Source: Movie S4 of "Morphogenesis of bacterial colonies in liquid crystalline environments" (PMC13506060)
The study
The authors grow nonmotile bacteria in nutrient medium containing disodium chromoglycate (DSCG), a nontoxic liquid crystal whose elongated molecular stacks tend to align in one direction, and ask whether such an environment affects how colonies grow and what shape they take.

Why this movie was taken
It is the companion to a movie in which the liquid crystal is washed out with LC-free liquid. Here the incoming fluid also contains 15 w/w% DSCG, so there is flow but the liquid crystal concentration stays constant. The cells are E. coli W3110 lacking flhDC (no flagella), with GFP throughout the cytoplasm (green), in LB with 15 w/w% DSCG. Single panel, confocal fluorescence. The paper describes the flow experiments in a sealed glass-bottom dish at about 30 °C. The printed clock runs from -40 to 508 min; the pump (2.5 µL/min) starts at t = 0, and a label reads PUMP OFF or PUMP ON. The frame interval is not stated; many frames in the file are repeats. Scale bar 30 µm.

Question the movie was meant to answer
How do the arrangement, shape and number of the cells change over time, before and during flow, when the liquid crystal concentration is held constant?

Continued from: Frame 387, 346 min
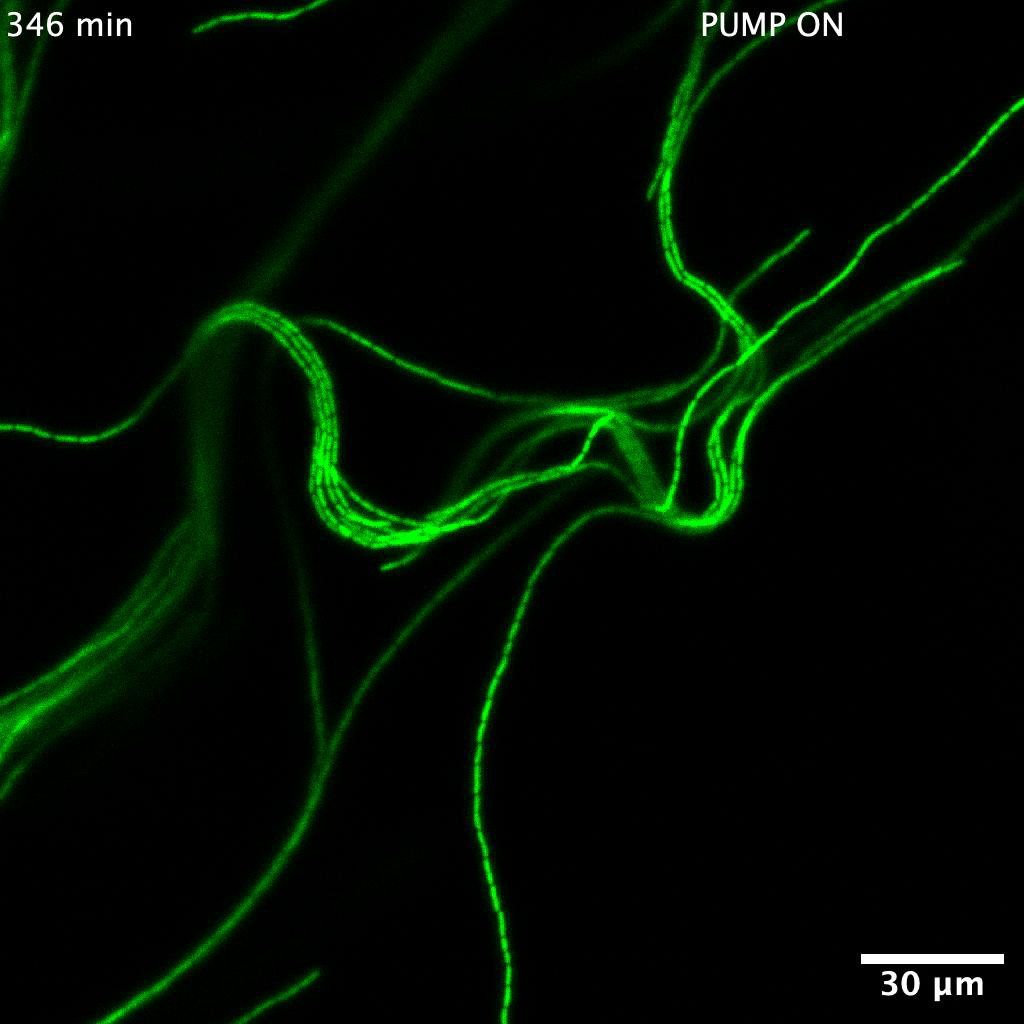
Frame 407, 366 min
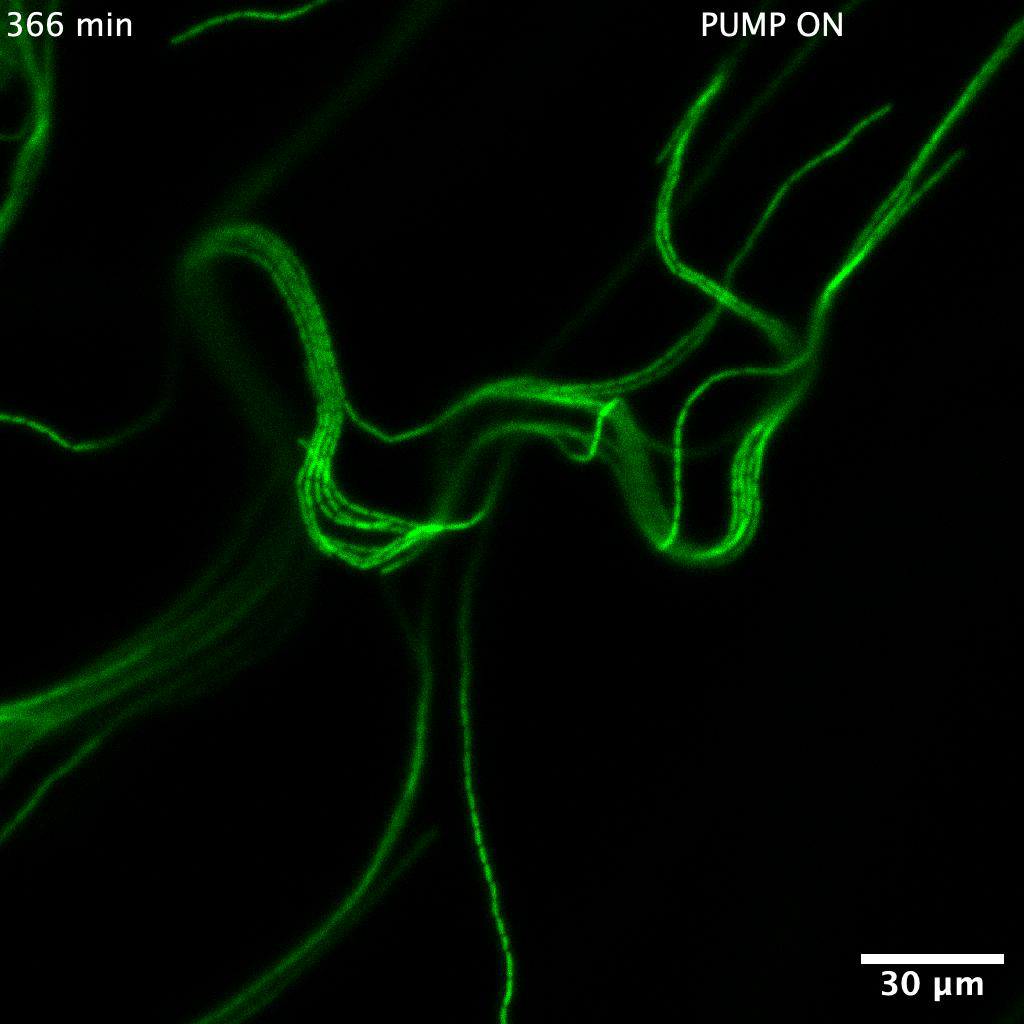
The cells' growth now buckles whole bundles. The arch of four or five files rises while its trough sinks, so the distance between them goes from about 50 to 70 µm in 20 min. A doubling time near 55 min predicts roughly 1.3-fold, so elongation can supply most of this, probably because the bundle's ends cannot slide freely. The neighbouring U also deepens by about 7 µm, and blurred limbs suggest that folding extends out of plane.

Zipping continues alongside. A single chain closes onto the arch's limb, its branch point travelling about 20 µm toward the trough and leaving a sharp kink. Another chain, leaving the base of the U, lifts against the adjoining limb by about 359 min, and outer chains merge into one line. Attraction fits this directional closing, although growth also presses chains together.

Free tips advance 30–40 µm, whereas constrained spans bend. Resolved rods remain short and end to end under flow.

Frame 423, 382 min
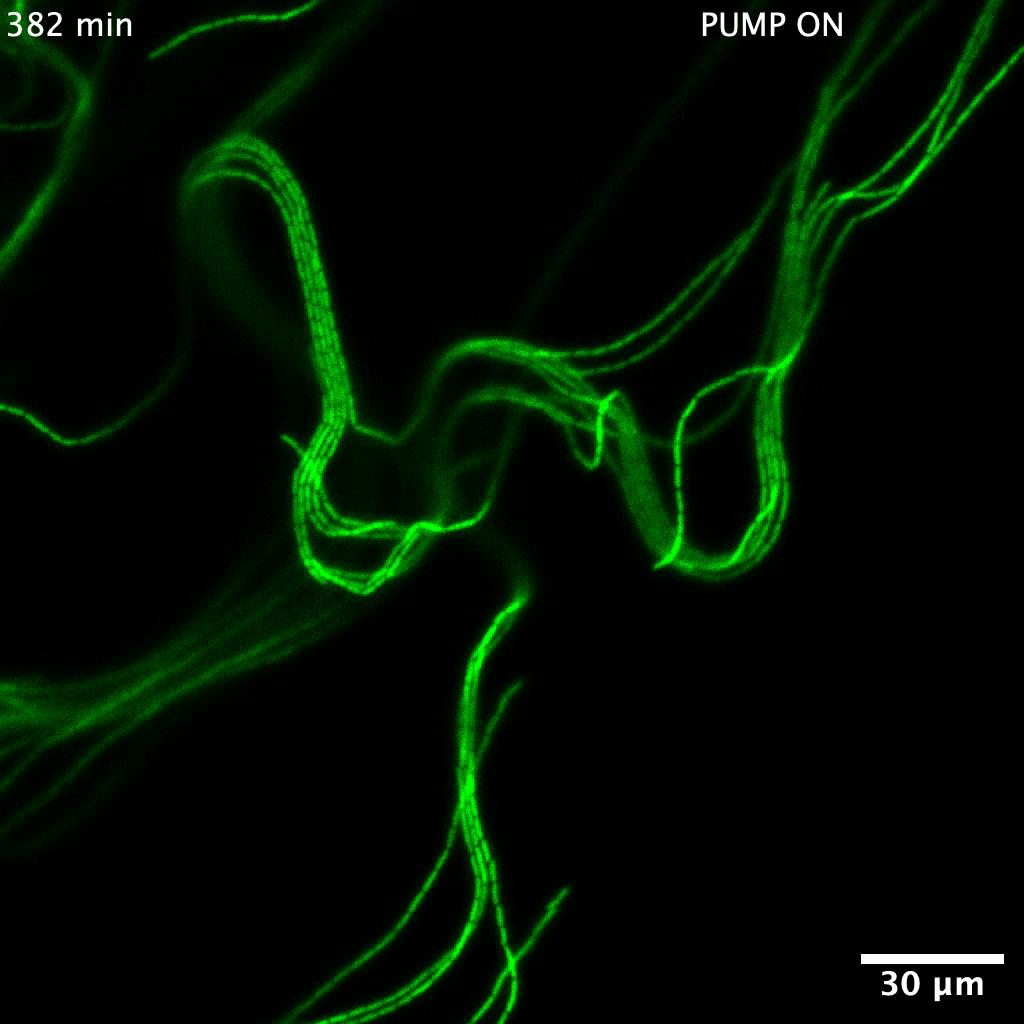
The cells' growth is now stretching bundles and splitting them, as well as buckling them. The arch gains about 25 µm from trough to crest (about 70 to 95 µm, 1.35-fold). A 55-min doubling predicts only 1.22-fold, so straightening, sliding or flow probably adds some. At the trough, inner and outer files part, leaving a lens-shaped gap, probably because files with different excess lengths buckle separately.

The zigzag bundle beyond the U unfolds by about 371 min and lines up with the adjoining limb, too fast for growth alone; release of stored compression or flow could do this. The branch point then climbs about 30 µm, and neighbouring strands kink and fray.

The two deep chains zip together as their fork travels tens of micrometres along them, again fitting attraction. But a growing tip crosses that bundle without joining it, and a neighbouring pair loosens, so side-by-side contact is reversible rather than glued. Rods stay short and end to end.

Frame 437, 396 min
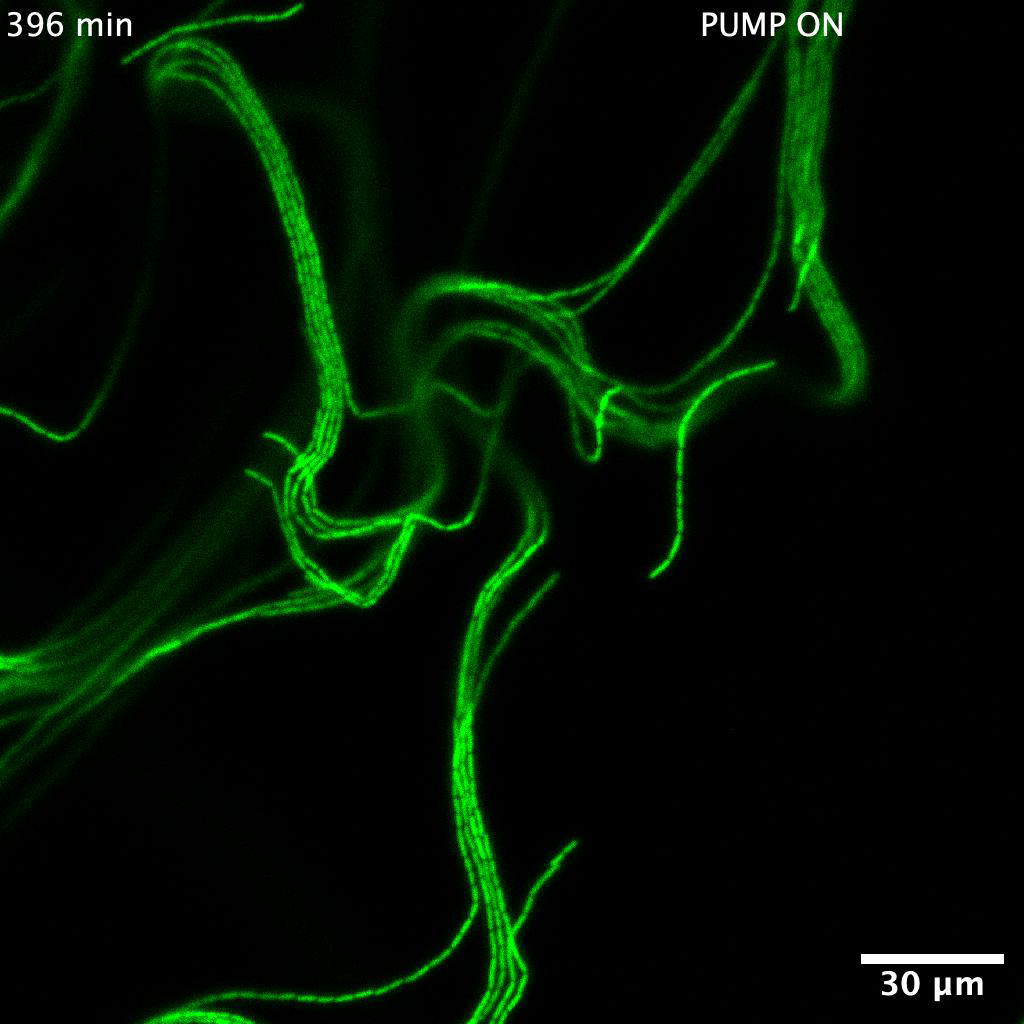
The cells' lengthening now opens some connections as well as buckling others. The arch gains a further 23 µm from trough to crest (about 94 to 117 µm, 1.25-fold in 14 min), close to the 1.19-fold that a 55-min doubling predicts. Below it, an outer file that had been gapping from its neighbours ends free by 396 min, supporting the idea that unequal lengths split bundles.

The U opens outward and its base rises and leaves focus. The thin chain bridging it is no longer held at both ends: by about 386 min its lower end projects free past the base, which then slides away behind it. The chain stays attached at the adjoining limb, sharply kinked there, and parts at that kink between 392 and 393 min as the limb moves off. The gap reaches about 12 µm by 396 min. With its other end free it could carry tension only through drag and contact with the bundle, so sharp bending at the junction may have weakened it as much as pulling did. Whether the base of the U itself broke is unclear.

Meanwhile, the frayed strands beyond the U zip into a broad bundle by about 389 min, and the deep chains' fork moves roughly 20 µm down, making four or five files. One chain still crosses obliquely. Resolved rods stay short and end to end, despite flow.

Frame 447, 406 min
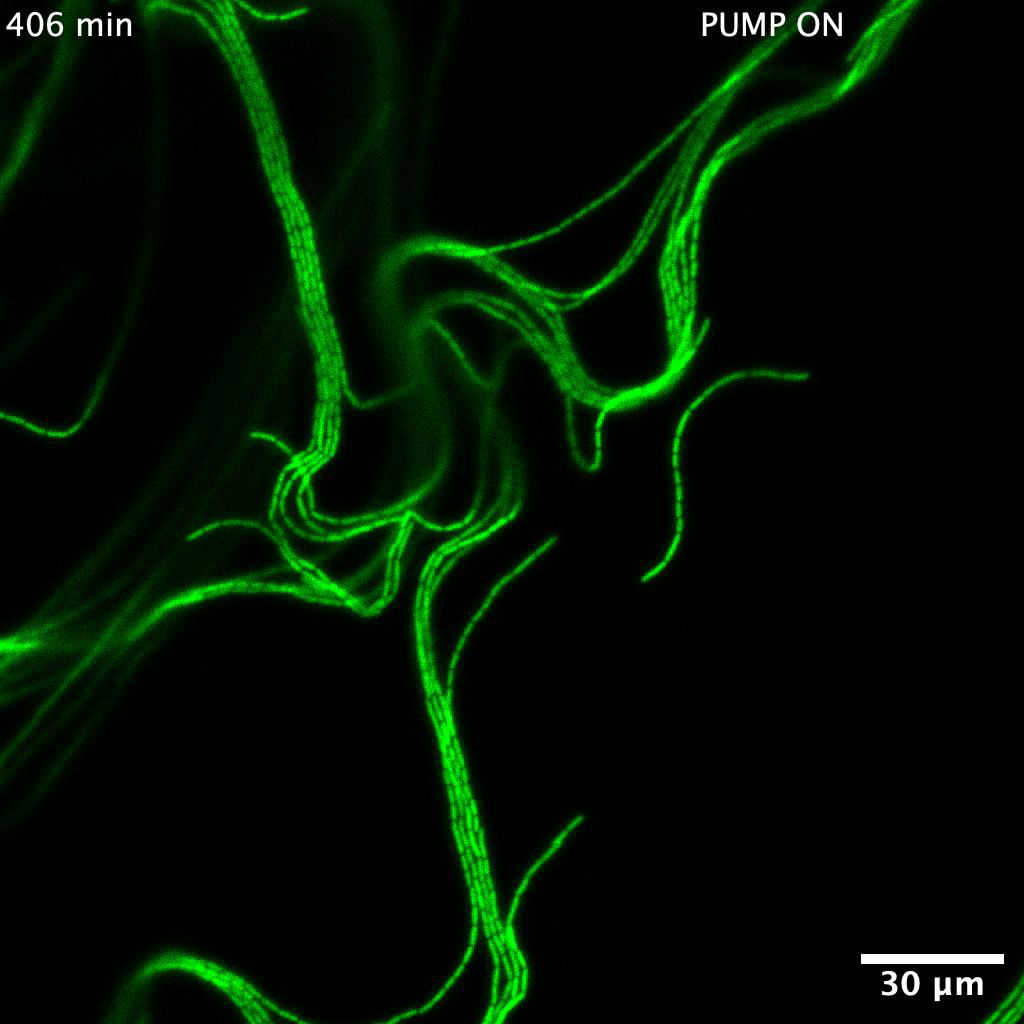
The cells' growth now feeds long bundles that are being drawn straight faster than they can lengthen locally. The U's far limb retracts away from the trough, its lower bend travelling about 60 µm in 10 min. As the connecting stretch returns to focus, the bundle proves continuous from trough to limb. This settles the earlier doubt: its base did not break, but had folded out of plane. Release of stored compression, whole-bundle sliding or flow could pull it. The bundled files thus stayed joined through a large fold, while the single chain had parted at one kinked junction.

That severed chain, free at both ends, offers a nearly unloaded test of growth: it lengthens from about 57 to 64 µm (1.13-fold), matching a 55-min doubling, and keeps its curved shape instead of relaxing straight.

Contacts keep exchanging. A strand beside the U swings up against its neighbours, then the group splits, one strand staying taut while others sag toward the limb. The arch's crest rises out of view, and another bundle bows upward by about 12 µm. Rods remain short and end to end under flow.

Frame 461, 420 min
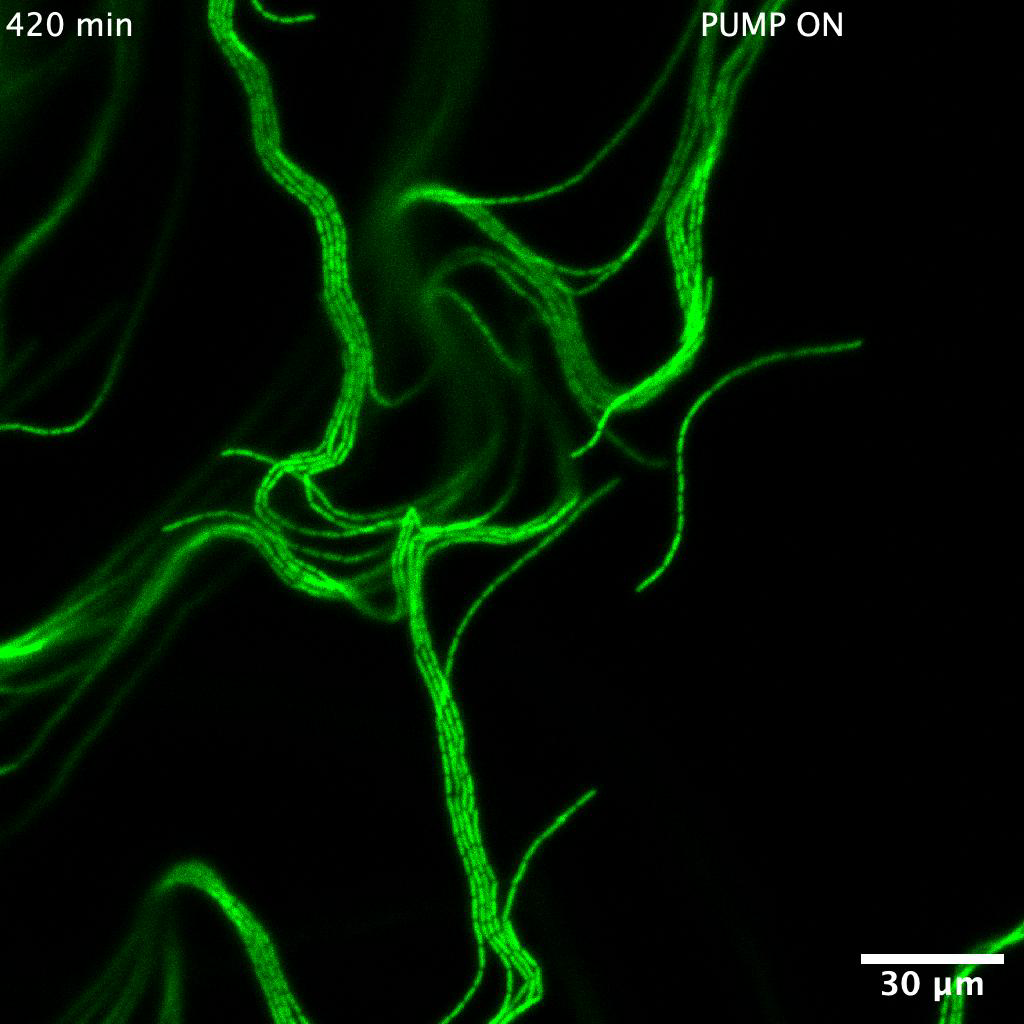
The cells' growth now loads the bundles until they buckle in several places. The long straight bundle of about five files becomes wavy from about 413–415 min onward, its files bending together. Several short undulations instead of one broad bow suggest that the surrounding liquid crystal, through drag or elasticity, resists sideways motion. Another bundle arches up by about 19 µm. The severed chain, nearly unloaded, lengthens from about 67 to 80 µm (1.2-fold), still matching a 55-min doubling, so flow has not slowed growth.

A hairpin strand hanging from the U's base sharpens and snaps at its apex between about 418 and 420 min. Its two ends then splay past each other, consistent with release of stored bending. A neighbouring tip, advancing about 18 µm, reaches it at about 417–418 min and may have triggered the break.

The bundle below the trough folds where it was smoothly curved: by about 412 min its bend lies at nearly a right angle against the trough's strands, and its upper stretch then straightens alongside the U's side of the trough. Resolved rods remain short and end to end.

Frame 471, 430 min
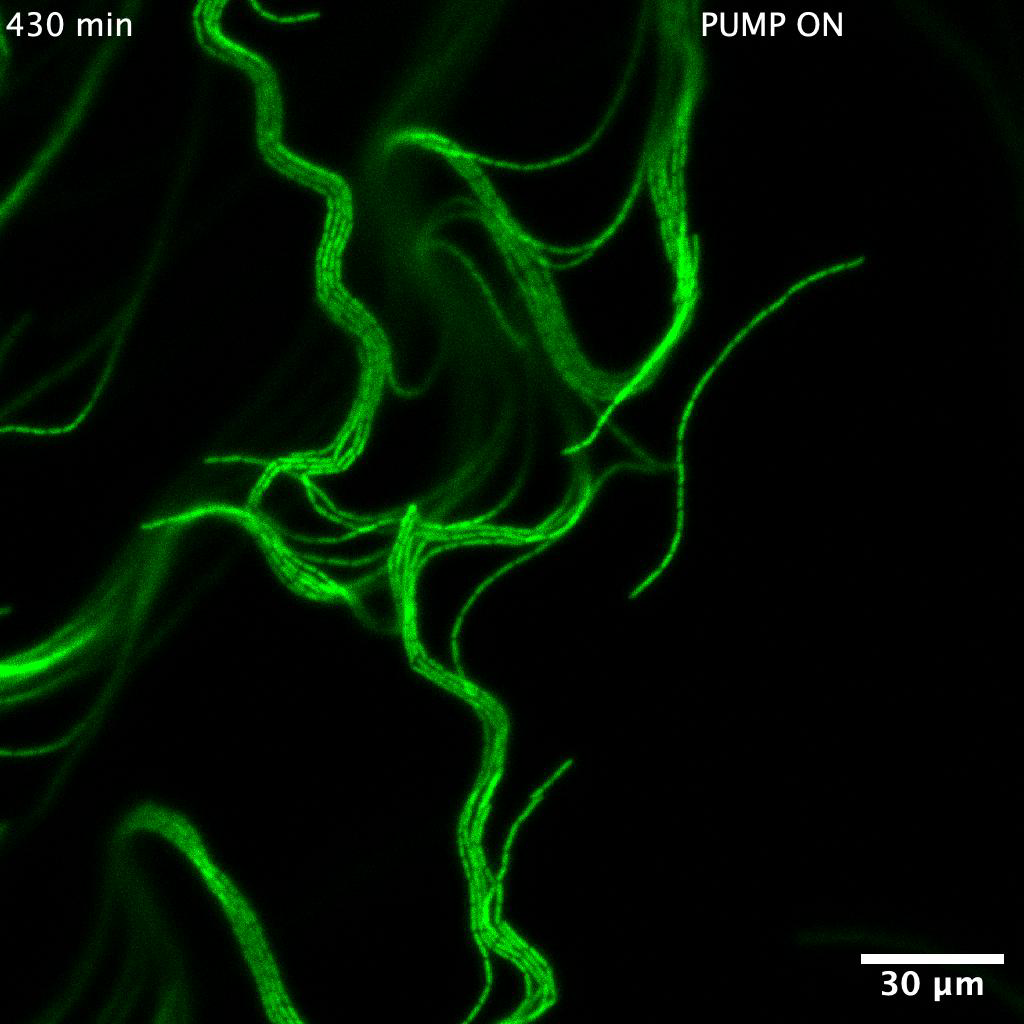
The cells' growth now buckles bundles that had carried the load while nearly straight. Below the trough, the bundle changes little at first, then bends from about 423–425 min into an S with a sharp upper kink by 430 min. Its path lengthens from about 83 to 97 µm while its ends separate by only a few micrometres. This 1.17-fold gain is near the 1.13-fold predicted by a 55-min doubling, so growth between constrained ends can supply most of the bend. The wavy bundle's undulations sharpen in the same way, and its files still bend together.

The severed chain lengthens from about 81 to 92 µm (1.14-fold), so growth has not slowed. Its outer half now uncurls, its tip rising about 17 µm; flow or chains passing out of focus may help.

A single chain closes onto the bundle's bend beside the trough, again fitting attraction. Near another chain's tip, a junction opens and the last 11 µm steps sideways, supporting the idea that separated ends slide past each other. Resolved rods remain short and chained.

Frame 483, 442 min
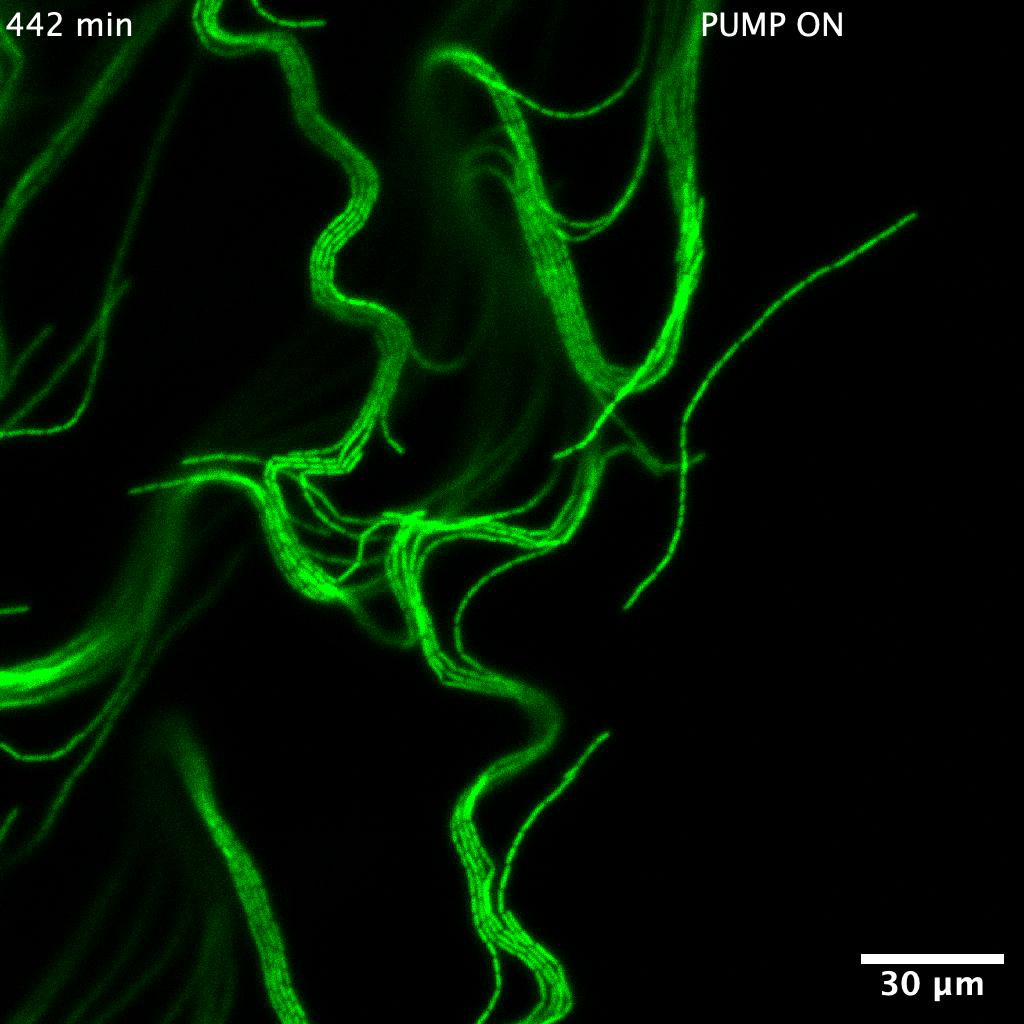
The cells' growth keeps deepening the bundle buckles, which now spread out of plane as well as sideways. The S below the trough swings its upper bend outward by about 12 µm, and that bend blurs as it leaves focus. Its traceable path grows from about 69 to 82 µm (1.19-fold, against 1.16-fold predicted by a 55-min doubling), so elongation can nearly supply it. The wavy bundle's undulation roughly doubles in amplitude, files still bending together. From about 438 min, however, one file's free end peels from its lower limb, probably because files carry unequal excess length.

The nearly unloaded severed chain grows from about 93 to 109 µm (1.17-fold), again on schedule. Its outer half straightens further.

Contact also builds: the wavy bundle's lower bend closes the gap to the neighbouring bundle, and the stepped tip lies nearly in line again, so its displaced junction was not a lasting break. The U's near limb, the one beside the wavy bundle, steepens as the crest above it rises about 17 µm. Rods remain short and chained under flow.

